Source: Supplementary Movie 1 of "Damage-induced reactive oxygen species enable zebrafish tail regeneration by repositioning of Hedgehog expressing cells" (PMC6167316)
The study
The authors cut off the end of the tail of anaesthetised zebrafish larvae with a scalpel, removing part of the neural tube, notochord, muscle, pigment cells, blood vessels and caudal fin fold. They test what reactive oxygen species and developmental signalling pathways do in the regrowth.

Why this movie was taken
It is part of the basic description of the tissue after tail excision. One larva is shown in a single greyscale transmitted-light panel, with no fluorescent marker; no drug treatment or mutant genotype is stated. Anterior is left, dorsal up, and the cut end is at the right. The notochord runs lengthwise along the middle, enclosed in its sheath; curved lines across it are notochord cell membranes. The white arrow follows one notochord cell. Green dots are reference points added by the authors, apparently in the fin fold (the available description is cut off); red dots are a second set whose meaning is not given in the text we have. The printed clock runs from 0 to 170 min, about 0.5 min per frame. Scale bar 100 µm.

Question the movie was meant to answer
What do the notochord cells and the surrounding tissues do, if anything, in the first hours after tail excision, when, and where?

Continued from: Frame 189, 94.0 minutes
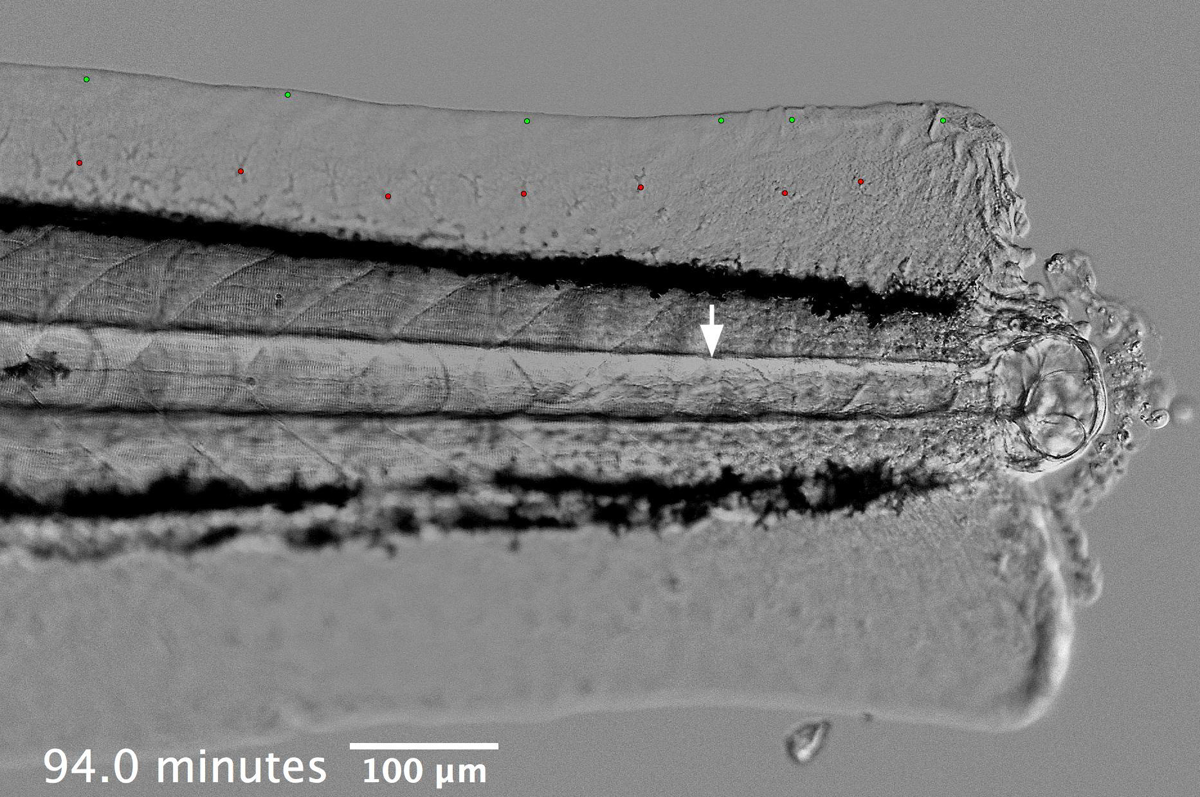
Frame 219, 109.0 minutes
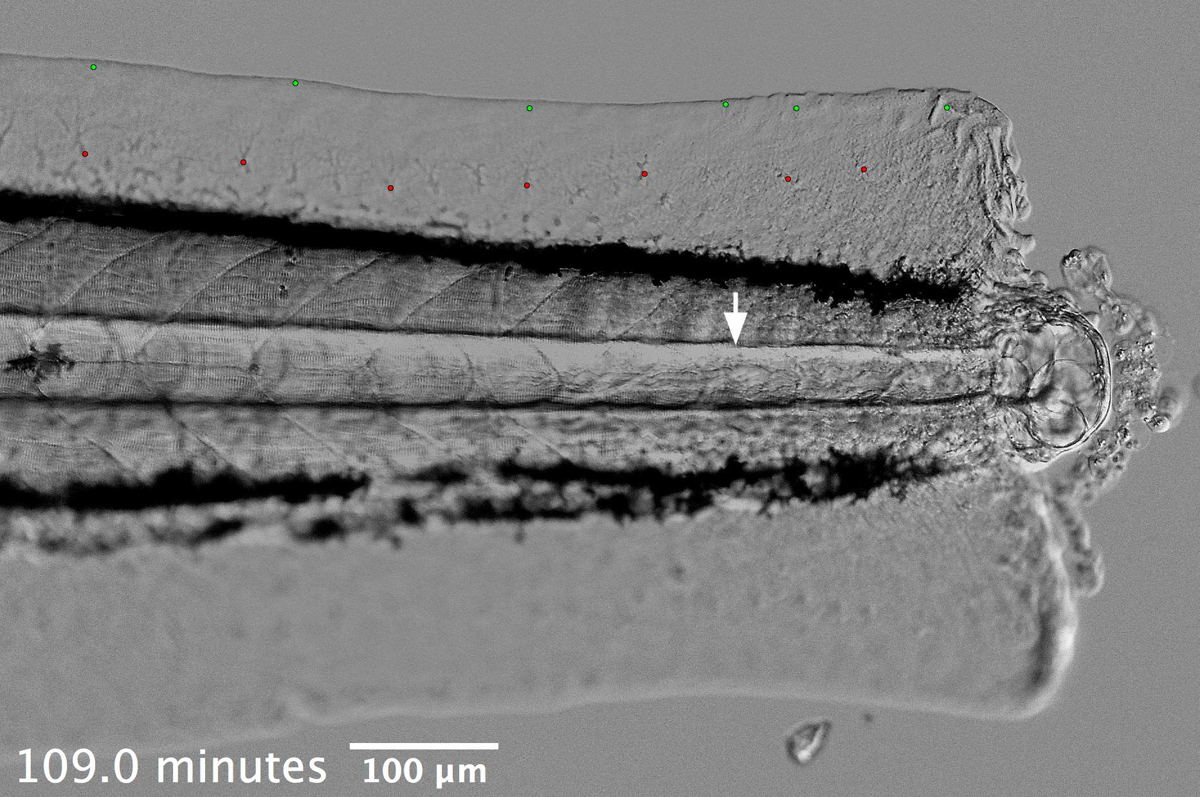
The notochord is still pushing cells into the bead at nearly the same pace. The membrane at the arrowed cell advances about 20 µm in 15 minutes, close to 1.4 µm/min. The flow along the rest of the rod eases only by about a tenth, a continuation of its gradual decline. Inner-fold marks shift only about 2–4 µm posteriorly, so most of this is real sliding within the sheath. Cells move more slowly with distance from the cut, about 0.6–0.7 µm/min at the forward end of the view against about 1.5 near the stump, so the column is still stretching toward its open end.

The bead's rear face moves about 4–5 µm, little more than the tail itself. The bead becomes slightly taller, and its rounded profiles regroup, so incoming cells are probably accommodated by spreading and repacking.

The far-forward epidermal edge gains only a few micrometres on the inner fold, and elsewhere the two layers move nearly together. The epidermal movement is thus fading much faster than the extrusion, so local epidermal gathering is unlikely to set the pace of the cells. Persistent tension elsewhere, or slow release of the compressed column, could sustain it.

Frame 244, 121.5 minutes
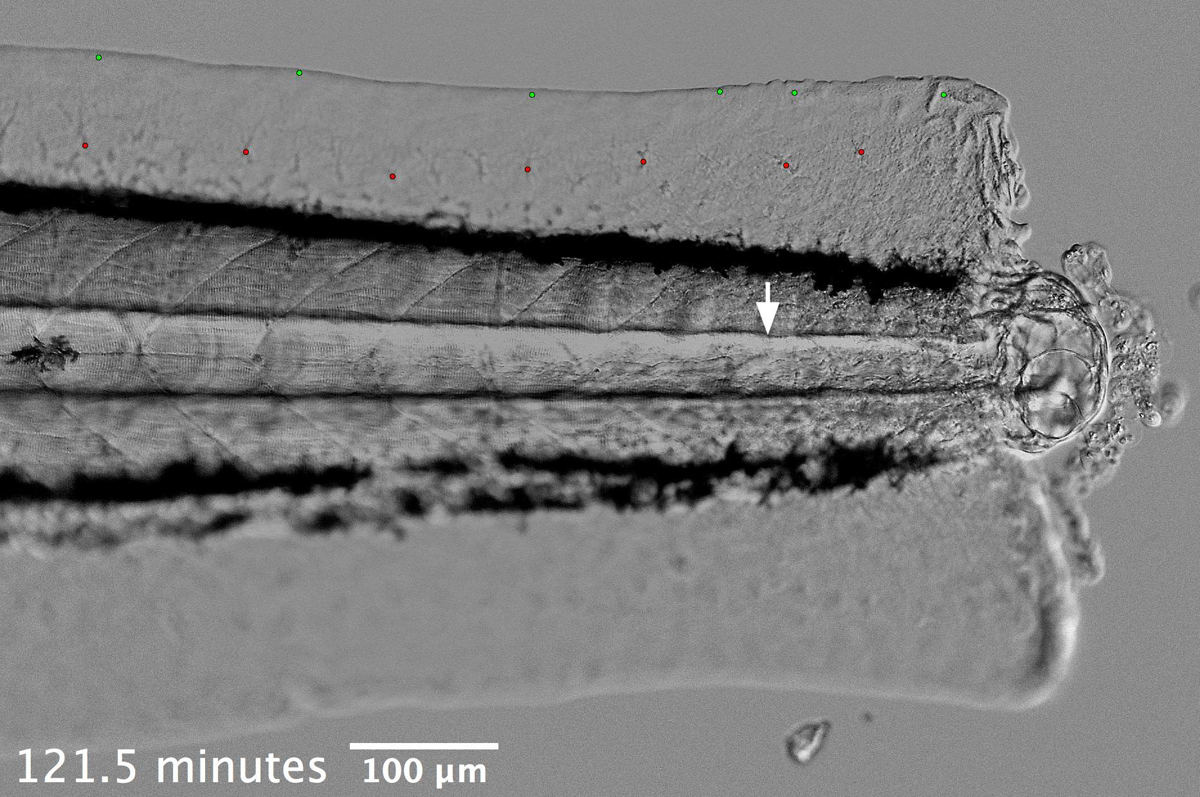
The notochord keeps sliding at an even pace. The membrane at the arrowed cell advances about 19 µm in 12.5 minutes, close to 1.5 µm/min, and neighbouring membranes run parallel to it. The muscle and inner fold beside it barely move along the axis, so nearly all of this is sliding within the sheath. Neither a sudden loss of turgor nor a blockage by the packed bead is apparent, though a slowly falling pressure would also look this smooth.

The bead's rear face holds still or recedes by 2–3 µm, while its rounded profiles regroup and one large profile becomes prominent. The arriving volume is therefore probably taken up by repacking, perhaps with some fluid loss.

Inner-fold marks shift about 1–2 µm posteriorly far forward and 1–2 µm anteriorly near the wound, at most a slight renewed shortening. The far-forward epidermal edge gains about 1–3 µm on them, so residual epidermal tension could still contribute to extrusion. The whole tail also swings dorsally.

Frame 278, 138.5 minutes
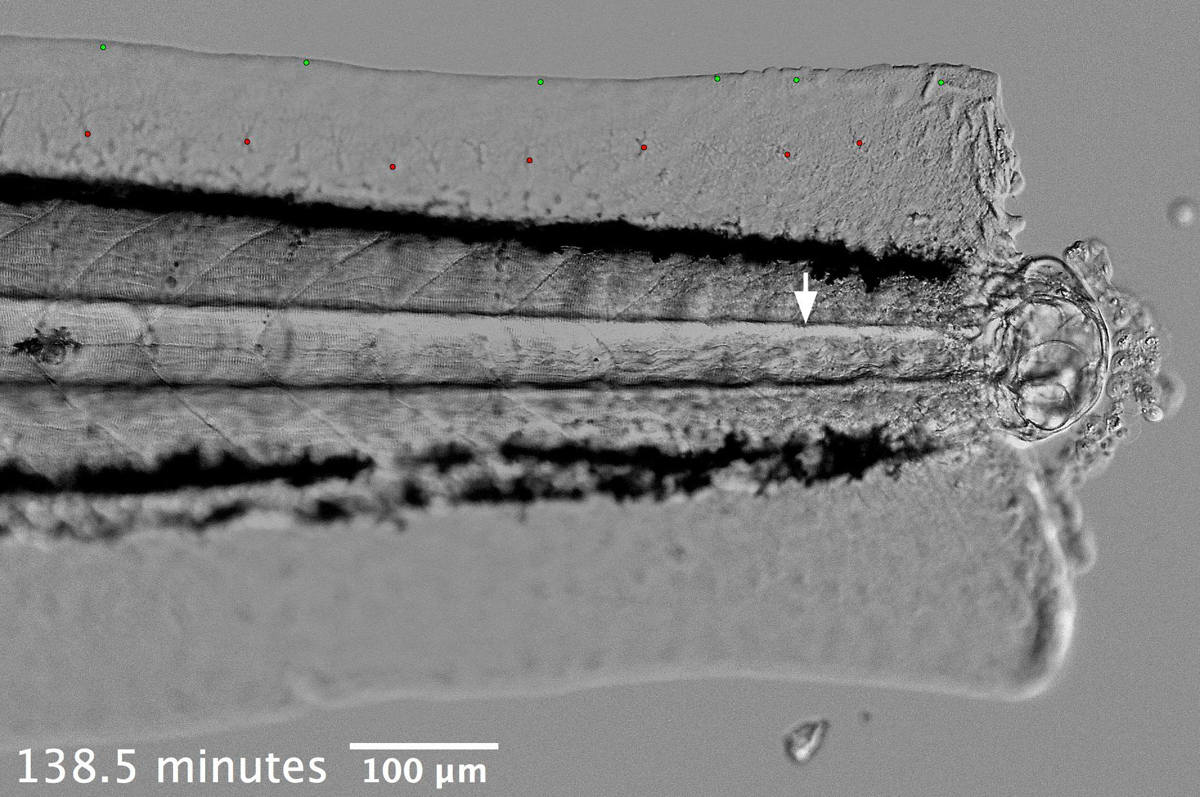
The notochord continues to feed cells toward the bead. The arrowed cell advances about 24 µm in 17 minutes, a smooth 1.4 µm/min. The muscle, melanophores and inner fin fold beside it shift axially by no more than about 2 µm, so nearly all of this is sliding within the sheath, without visible tail shortening. The cell's own constant pace hides a slow decline: cells passing a given point now move about a quarter to a third slower than at 52 minutes, roughly 0.9 µm/min against 1.2 mid-tail and 1.4 against 2.0 near the stump. Falling pressure or growing resistance from the packed bead could cause this.

The bead's rear face barely advances and its height hardly changes, while its large profiles rearrange. A separate rounded profile swells on its dorsal side from about 126 minutes, outside the bead's own outline, so it may be a bleb of the covering tissue or an escaping notochord cell.

The dorsal epidermal edge moves 3–6 µm toward the wound far forward and mid-tail, gaining up to 5–6 µm on the inner fold, but draws back slightly or stays still closer to the wound. This persistent gathering, now extending to mid-tail, keeps epidermal tension a plausible contributor to squeezing.

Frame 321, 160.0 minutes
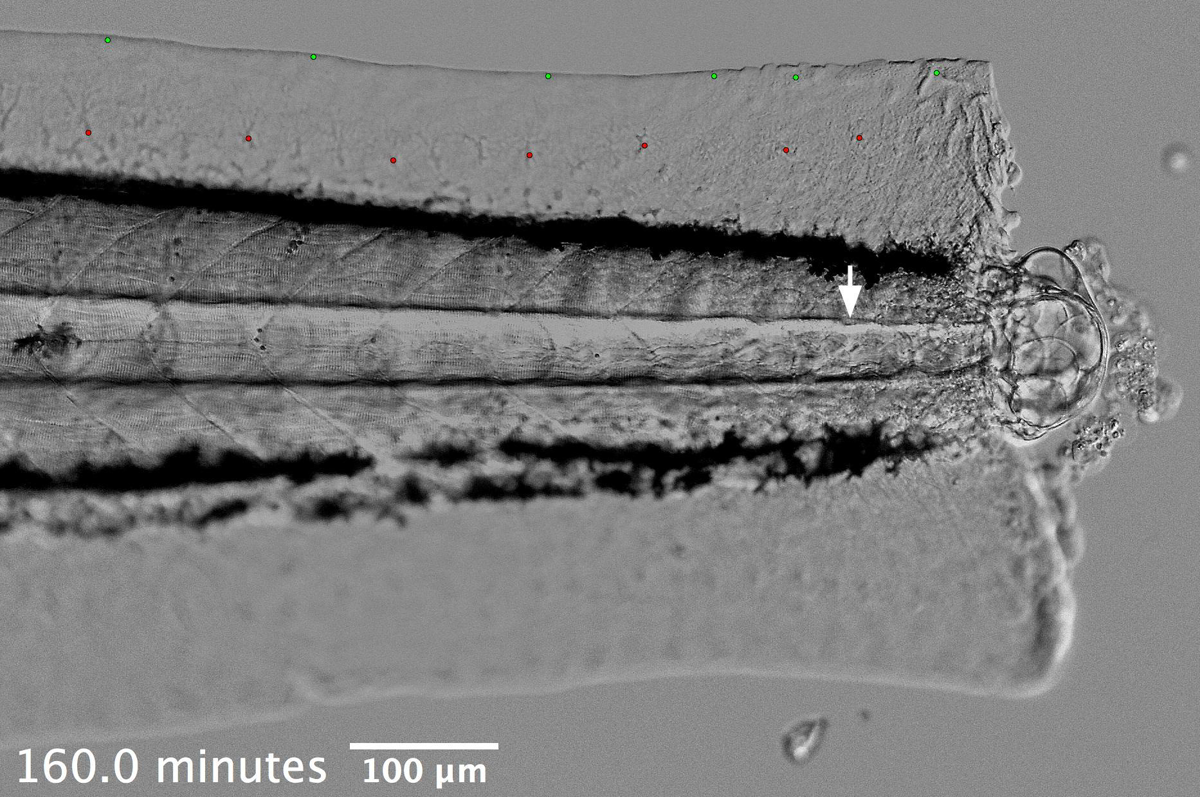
The notochord is still driving its cells toward the bead more than two and a half hours into the recording, and it does so smoothly. The membrane at the arrowed cell advances about 30 µm at a constant 1.4 µm/min. The muscle and inner fin fold stay within about 1 µm axially, so this is sliding within the sheath. Cells further forward move more slowly, about 0.6–0.8 µm/min at the far end of the view, so the column still stretches toward its open end. An even glide in a tail that has stopped shortening suggests a lasting pressure difference along the rod.

The bead's rear face recedes by about 1–2 µm, while its large profiles regroup into a more crowded set, so it probably absorbs new cells by repacking. The rounded profile on its dorsal side enlarges and clears; it still lies outside the bead's outline, and nothing here identifies it as a notochord cell.

The dorsal epidermal edge converges slowly from both sides: far forward and mid-tail it advances 3–5 µm, while near the wound it draws back 1–3 µm over nearly stationary deeper tissue. Slow local epidermal contraction would explain this better than a pull from the wound alone. Its timing does not show that it drives the extrusion.

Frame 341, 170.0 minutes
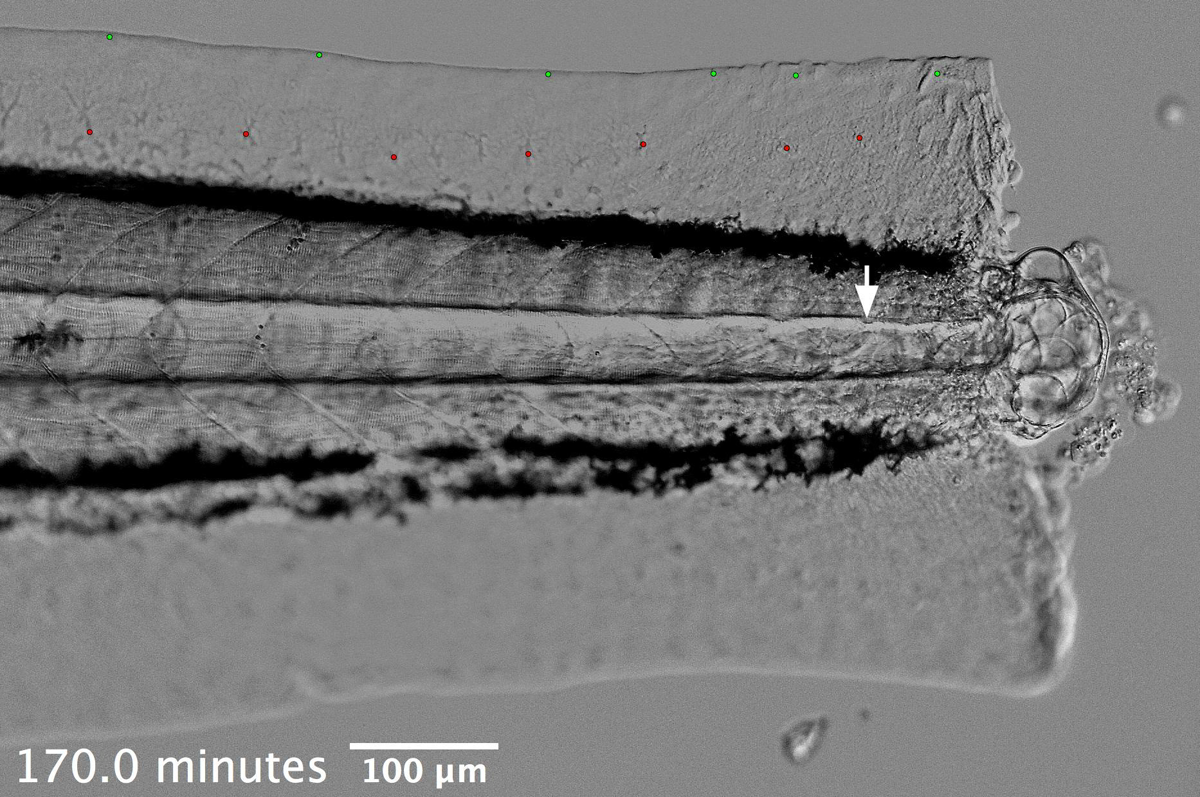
The notochord is still extruding at the end of the recording, without a clear change of pace. The membrane at the arrowed cell advances about 14 µm in 10 minutes, roughly 1.4 µm/min, and the flow along the rest of the rod is also unchanged over this interval. Muscle beside it stays nearly still, so this is sliding within the sheath. The drive has therefore not been exhausted after nearly three hours.

The bead's rear face holds its position while its large profiles regroup, consistent with repacking of the arriving cells.

The dorsal epidermal edge advances about 1–4 µm far forward but is otherwise almost stationary, and inner-fold marks move no more than about 2 µm. The slow drawing back near the wound has paused while extrusion continues, so the two are not tightly linked.

Summed across the movie, the arrowed cell has travelled about 260 µm, about 1.5 µm/min overall and far beyond any tissue shortening. Early contraction probably helped, but sustained tension and stored turgor remain unseparated.

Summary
The notochord is a rod of turgid vacuolated cells confined by a stiff sheath, and amputation opens its posterior end. Its cells slid toward the wound from the first minutes, along the whole visible rod, while their membranes reversed from bowing toward the head (0 minutes) to bowing toward the wound (complete by 5.5 minutes). The arrowed cell moved about 28 µm by 9 minutes, nearly stalled at about 8–13 minutes, then settled from about 20 minutes to a smooth 1.4–1.5 µm/min, to total about 260 µm by 170 minutes. From about 13–15 minutes the cells emerged as a bead, obvious by 30.5 minutes, whose rear face barely advanced after 73.5 minutes while its cells repacked. In related work this bead secretes Hedgehog ligands that recruit regenerative cells (PMC12586446).

The stump shortened, mostly before 52 minutes. Inner-fold marks retracted little far forward but almost 50 µm near the wound. Fin-edge marks instead moved up to about 54 µm toward the wound in the forward and mid-tail, but retracted about 28 µm beside it, and the wound-side fold creased. This suggests that epidermis gathered posteriorly over contracting deeper tissue. Such tension could squeeze the notochord, together with stored turgor, but neither force was measured.

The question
The movie clearly answers what moved, when and where, but only partly answers why. Notochord cells slid within their sheath from the start (0–9 minutes) and formed a bead at the cut end (30.5 and 73.5 minutes). Extrusion continued through 170 minutes. Deeper tissue shortened early, most strongly near the stump, whereas the fin edge moved posteriorly along much of the tail (0 versus 73.5 minutes). Both movements largely subsided before extrusion did.

The reversed bow of the membranes suggests that the cells are pushed passively from the anterior side and do not crawl. What supplies the push remains unresolved. Without markers or perturbations, the movie cannot separate epidermal contraction, muscle contraction and turgor release, or identify which cells the edge marks follow. It shows one larva.

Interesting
1. Extrusion outlasts tail shortening. The arrowed cell moved about 138 µm after 73.5 minutes, while the inner fold stayed nearly still. Its own pace was constant, but the flow at a fixed place fell, near the stump from more than 2.5 µm/min at 30 minutes to about 1.4 at the end. Sustained tension or slow release of compressed cells could explain this. The uncoupling is clear; its cause is not. Recutting the epidermis or inhibiting myosin midway, and comparing larvae with defective vacuoles, would test it.

2. The fin edge slips over deeper tissue most strongly in mid-tail, by roughly 60 µm, versus about 20 µm near the wound. Epidermis may therefore be recruited from a distance and slowed near the stump. I am confident of the differential movement, less of the layers. Photoconverted epidermal and mesenchymal cells would distinguish them.

3. After its first, uniform slide, the column stretches toward its open end: cells about 600 µm forward move at 0.6–1 µm/min throughout, about half the speed or less of those near the stump. The bead grows modestly and its cells repack. The cells could elongate, or lose vacuole fluid on exit. I am confident of the stretching and unsure about volume loss. Three-dimensional imaging of labelled membranes and vacuoles would measure both.

